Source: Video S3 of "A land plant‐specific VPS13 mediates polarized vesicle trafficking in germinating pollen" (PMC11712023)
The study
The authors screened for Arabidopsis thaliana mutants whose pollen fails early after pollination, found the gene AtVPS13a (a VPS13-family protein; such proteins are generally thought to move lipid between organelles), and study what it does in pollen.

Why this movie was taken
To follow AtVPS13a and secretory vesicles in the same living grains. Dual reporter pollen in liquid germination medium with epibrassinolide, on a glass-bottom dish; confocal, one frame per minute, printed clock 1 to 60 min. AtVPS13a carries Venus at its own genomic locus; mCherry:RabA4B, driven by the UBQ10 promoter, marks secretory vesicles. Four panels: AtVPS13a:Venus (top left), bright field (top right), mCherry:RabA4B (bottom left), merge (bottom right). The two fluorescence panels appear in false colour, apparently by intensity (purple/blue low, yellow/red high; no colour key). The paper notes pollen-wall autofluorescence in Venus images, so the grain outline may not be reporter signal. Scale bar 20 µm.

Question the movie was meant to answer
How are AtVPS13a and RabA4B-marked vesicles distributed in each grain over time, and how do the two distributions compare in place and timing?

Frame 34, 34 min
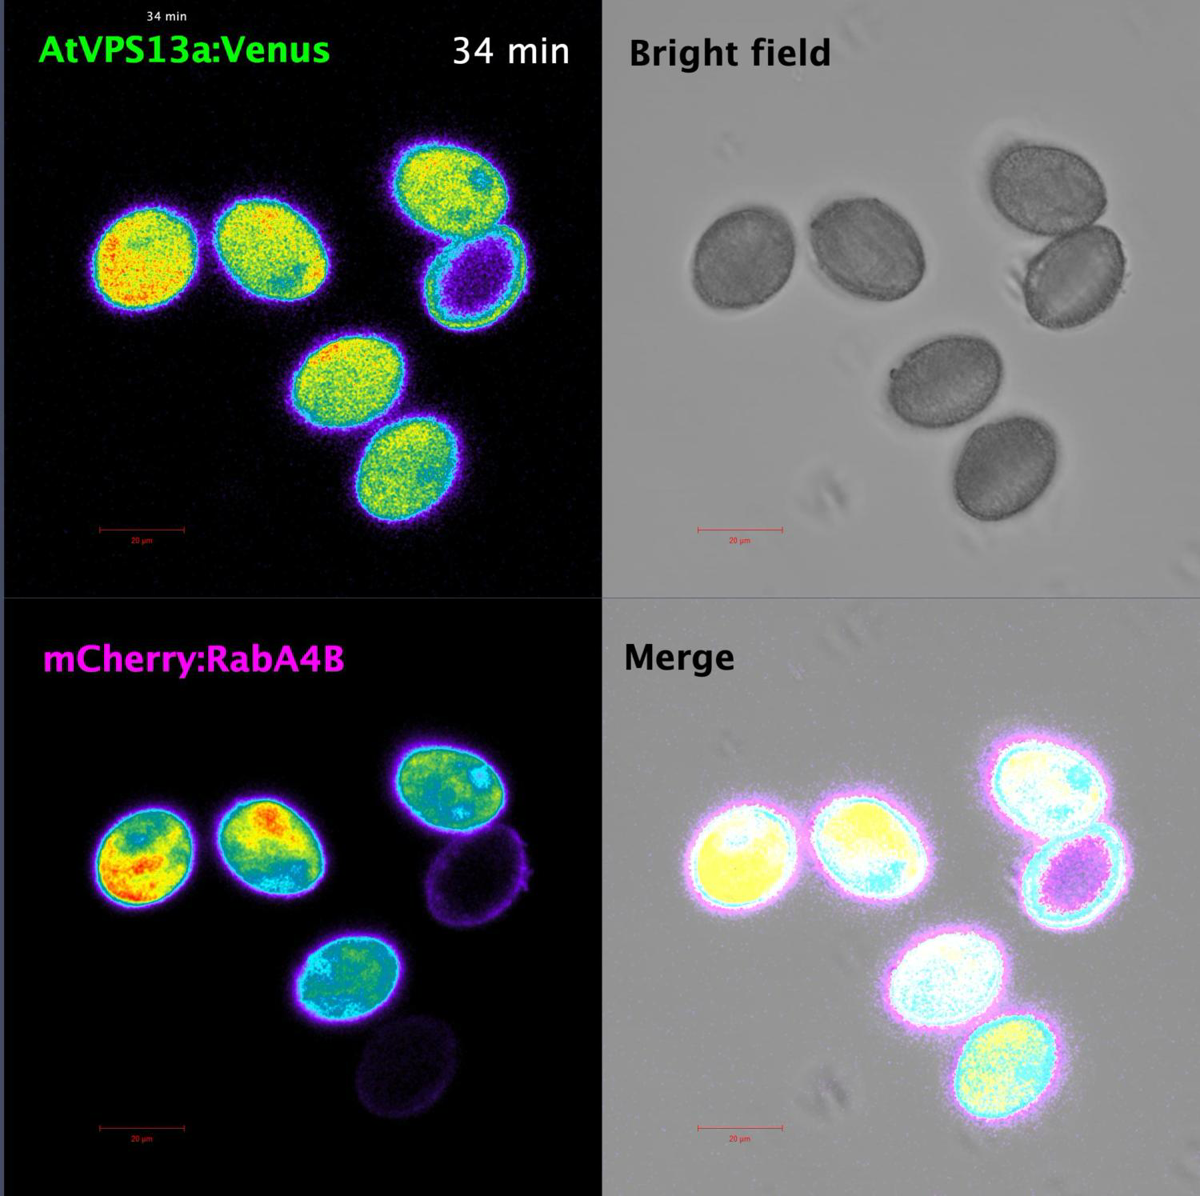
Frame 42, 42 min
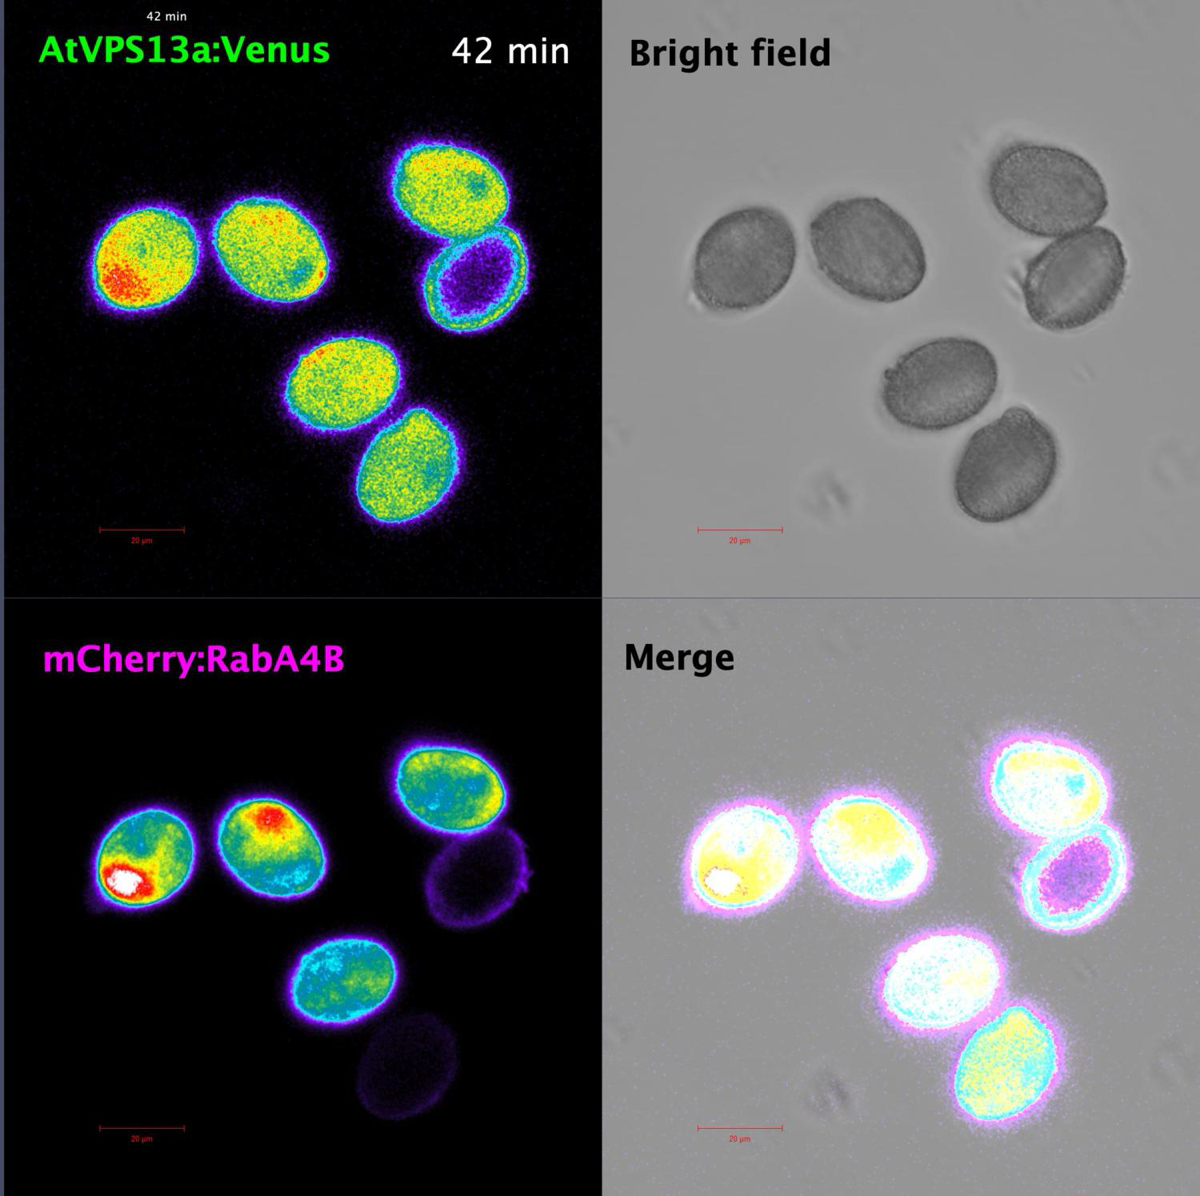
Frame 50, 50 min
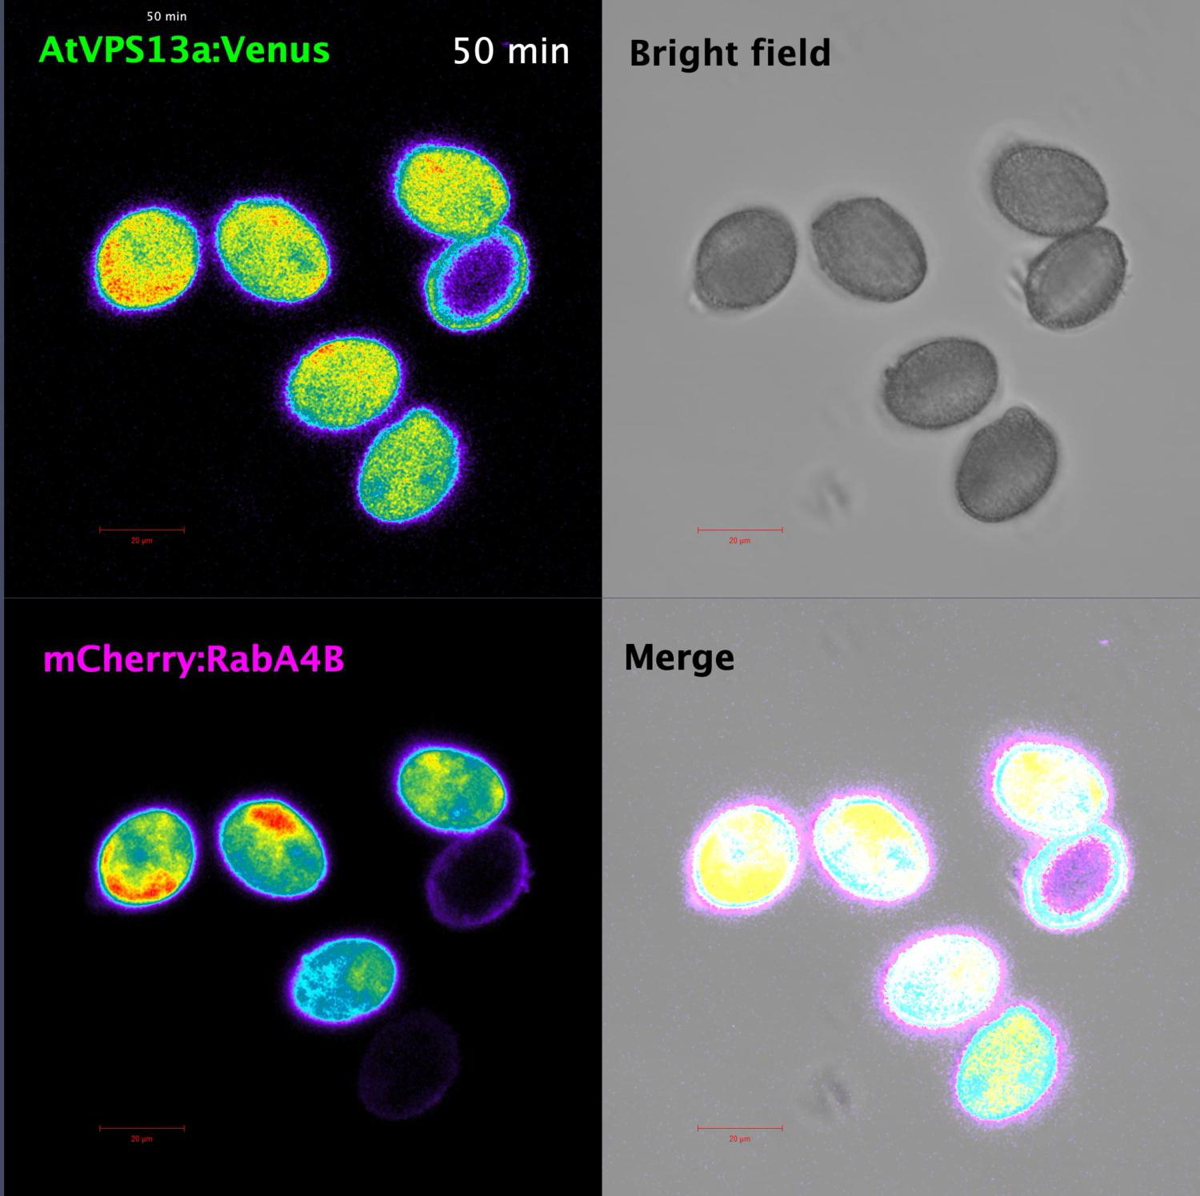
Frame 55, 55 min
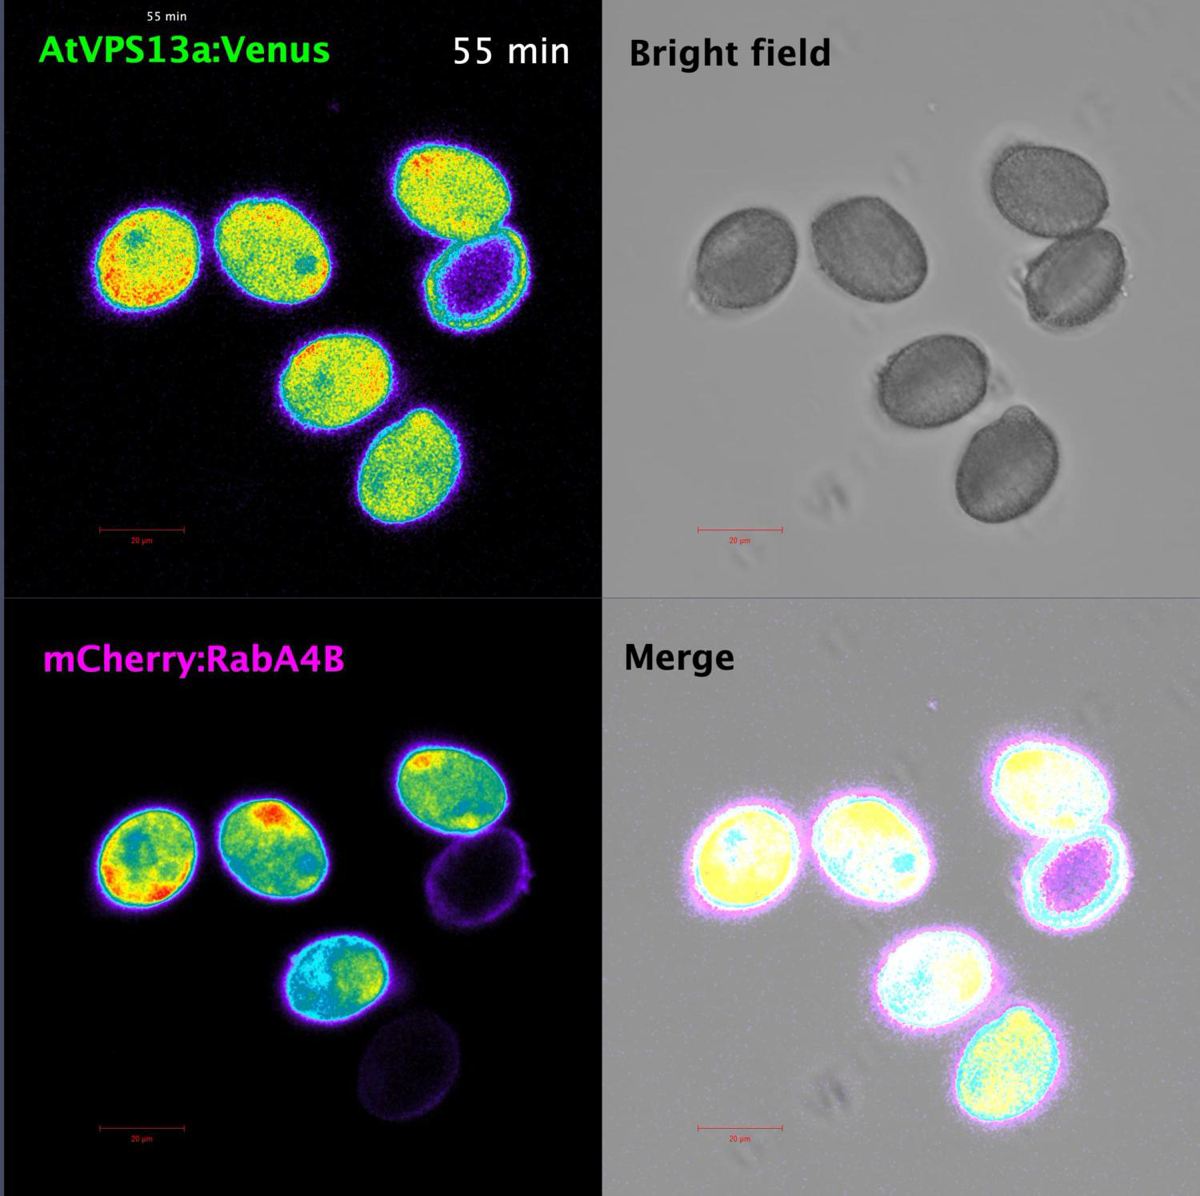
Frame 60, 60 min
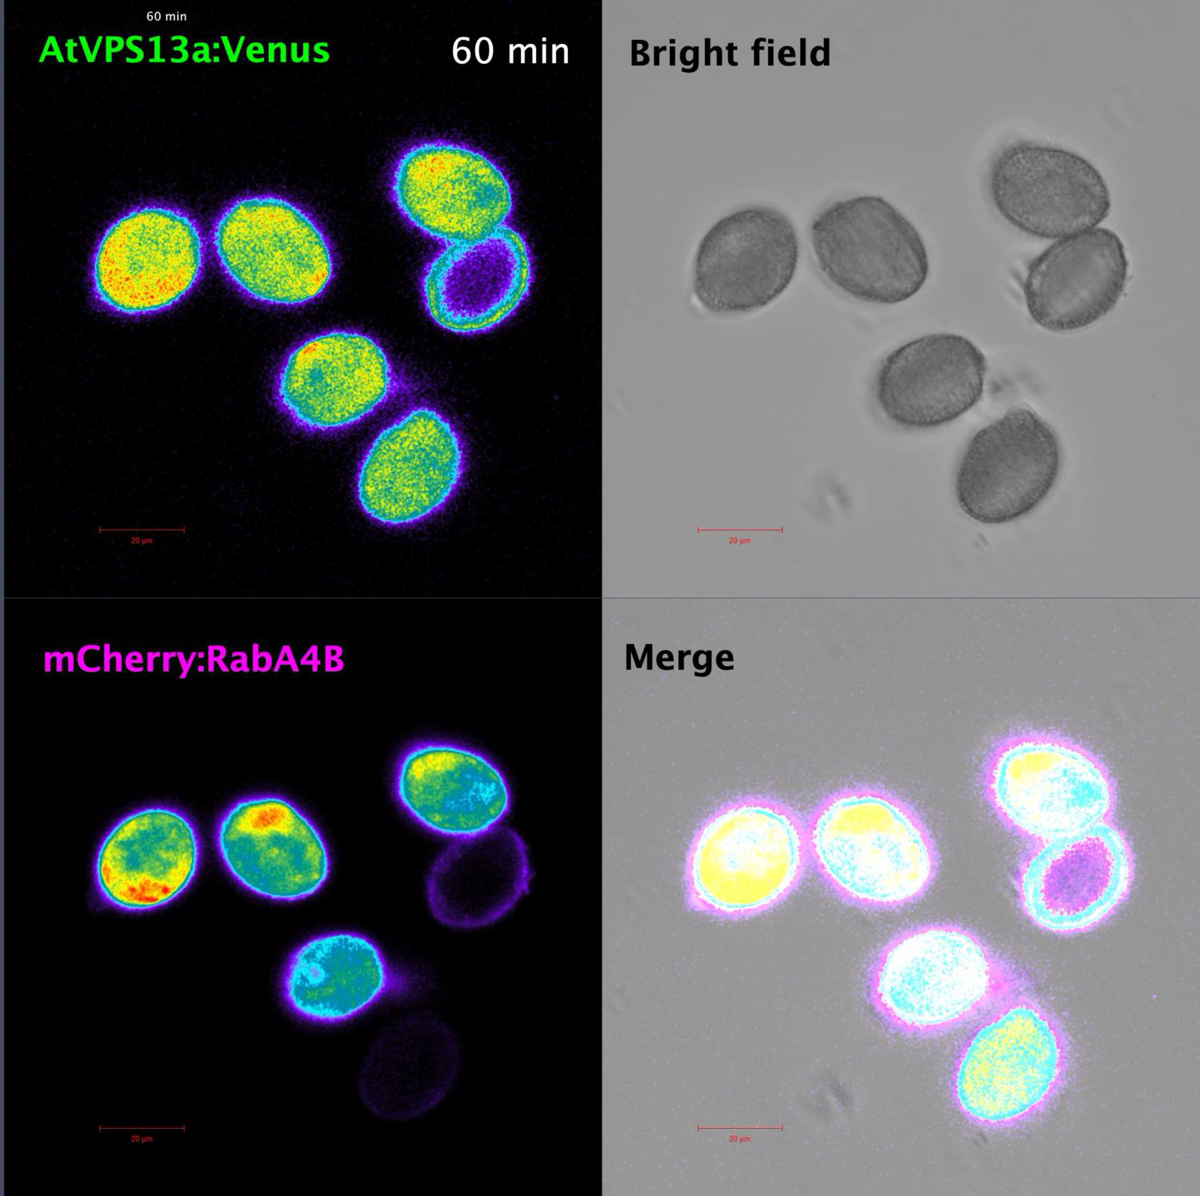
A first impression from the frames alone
AtVPS13a enriches at a future bulge site, then a dome appears within one frame and arrests. Seen: AtVPS13a became mildly richer under this end (about 10-15% above grain average in earlier notes) before a blunt dome appeared between 34 and 35 min. The dome stayed below 2 µm for 25 min, with no stable AtVPS13a focus at its tip. Established: Arabidopsis grains inflate a bulge before tip growth. Inference: wall yielding may be a fast mechanical step separable from sustained secretion, with AtVPS13a marking the site beforehand and tip growth failing to engage afterwards. An organelle pushing cytoplasm into that end is the main rival.

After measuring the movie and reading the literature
One pollen grain bulges suddenly, then stalls
In one pollen grain, a protein that helps set the direction of growth became about a tenth brighter under one spot; that spot popped out about 2 µm within a minute and then stayed about the same size for the remaining 25 minutes without forming a tube.

Before an Arabidopsis pollen grain makes a tube it polarises, yields at one site as a round bulge, and then switches to tip growth. One grain in Video S3, of five living grains, appears to reach the bulge and go no further before filming ends. That sequence is seen once; its cause is untested. The tests that would decide it (a free fluorescent protein, faster 3D imaging, longer filming, many grains) cannot be run on this movie.

The dome is real. The rim is flat to within 0.4 µm for 34 frames, then 1.8 µm out at frame 35, and 1.5-2.2 µm out until frame 60 (add about 5% for the scale bar). Bright field shows it independently. Focus drifts over frames 31-39, but neighbours change by 1.2% or less at the step and the dome outlasts the drift.

The AtVPS13a enrichment is present but weak and pulsed: absent to frame 20, 1.09-1.11 times the grain mean at frames 22-27, gone at frame 29 (rank 42 of 72), and 1.13-1.15 at frames 34-35. Averaged over frames 27-34 the later dome site is the richest rim position. Several results count against reading much into this. The circles overlap, so chance alone would give rank 1 roughly once in 15. The second pulse falls within the defocus. All three neighbours measured reach 1.07-1.19 without such a dome. A marker-poor area elsewhere in the grain moves during the same minutes, so cytoplasm redistribution may supply part of the contrast. RabA4B is not visible here.

The one-frame dome with a stall was found in none of three other movies opened. In Video S1 a stronger pole (1.21-1.34) precedes a bulge that grows over about five frames into a tube. Video S4's grain thickens at its pole without a tube, and Video S6 repeats these same grains. The middle grain here seems to discharge material late, which keeps a passive blister possible.

The source paper already plots enrichment before germination (Fig. 4f, n = 19) and pulses at the site (Figs 6, S10). The stalled dome was not found there. Vogler and colleagues described a grain that polarised its vesicle marker, bulged and arrested, and another that restarted over an hour later. Biphasic pre-marking is known for ROPGEFs.

This is a new example of a known stall after bulging. Mechanical yielding separable from secretion, and AtVPS13a as a causal mark, remain inference.

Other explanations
1. Cytoplasm or organelle redistribution. Seen: a marker-poor area near 340-10° (index about 0.84-0.88) deepens over frames 30-42. For: it moves while the site brightens, and other grains show similar asymmetry. Against: the site also exceeds the rim median. Not excluded without a volume marker. About 0.4 as a full or partial account of the enrichment (it does not explain the dome and is not exclusive with the best reading).

2. Passive blister or near-burst, not true germination. For: one-frame rise, no later growth; the neighbouring middle grain appears to discharge material at frames 53-60, so some grains in this dish lose integrity; Vogler notes bursting. Against: this dome is smooth and stable for 25 min with no leakage seen. About 0.2.

3. Focus drift or rotation revealing an existing bulge. Against: flat before, one-frame step, neighbours changed by 1.2% or less, persists after focus recovers. About 0.03.

4. Influence of the facing neighbour. For: the dome faces it. Against: a gap remains throughout. About 0.05, not exclusive.

5. Display or LUT artefact. Against: dome is independent in bright field; ranks need only a monotonic scale. Under 0.02.

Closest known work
Nearest: PMC4404733 (Vogler 2015; opened, passages and about 12,000 characters). Same: vesicle-associated ARO1-GFP marks the future site before germination, a round bulge forms, then a switch to tip growth; one pollen grain with a pre-germination ARO1 peak bulged and arrested as signal fell to 10%; a Lifeact grain stopped after bulging; another restarted 69 min after first bulging. Differs: other marker, gradual bulging, signal rising in the bulge before loss. Left as new: only that this marker is AtVPS13a and that this one bulge jumped within a minute.

PMC11712023 (source; opened): same marker and pre-bulge enrichment; stalled dome not found.

PMC12043234 (ROPGEF 2025; opened, passages): GEF8/9/11 accumulate transiently within 15 min before germination and return later (biphasic). Differs: peripheral plasma-membrane domain, other proteins.

PMC5225640 (SEC3A marks the germination site): abstract opening only, not opened.

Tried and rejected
Focus or rotation as cause of the dome (rejected). Enrichment beginning at frame 27 (rejected: about 22). Enrichment of this size being special to the dome site (rejected: 3 of 3 measured neighbours reach 1.07-1.19; the fourth, top right, was left out because it merges with a dead grain in the mask). First scale of 9.25 px/µm in a check was wrong and discarded. Positive control: the same measure finds the pole in Video S1 (1.21-1.34). The Venus-mCherry sector comparison failed on array size and was not rerun. No tool calls remained for the final check.

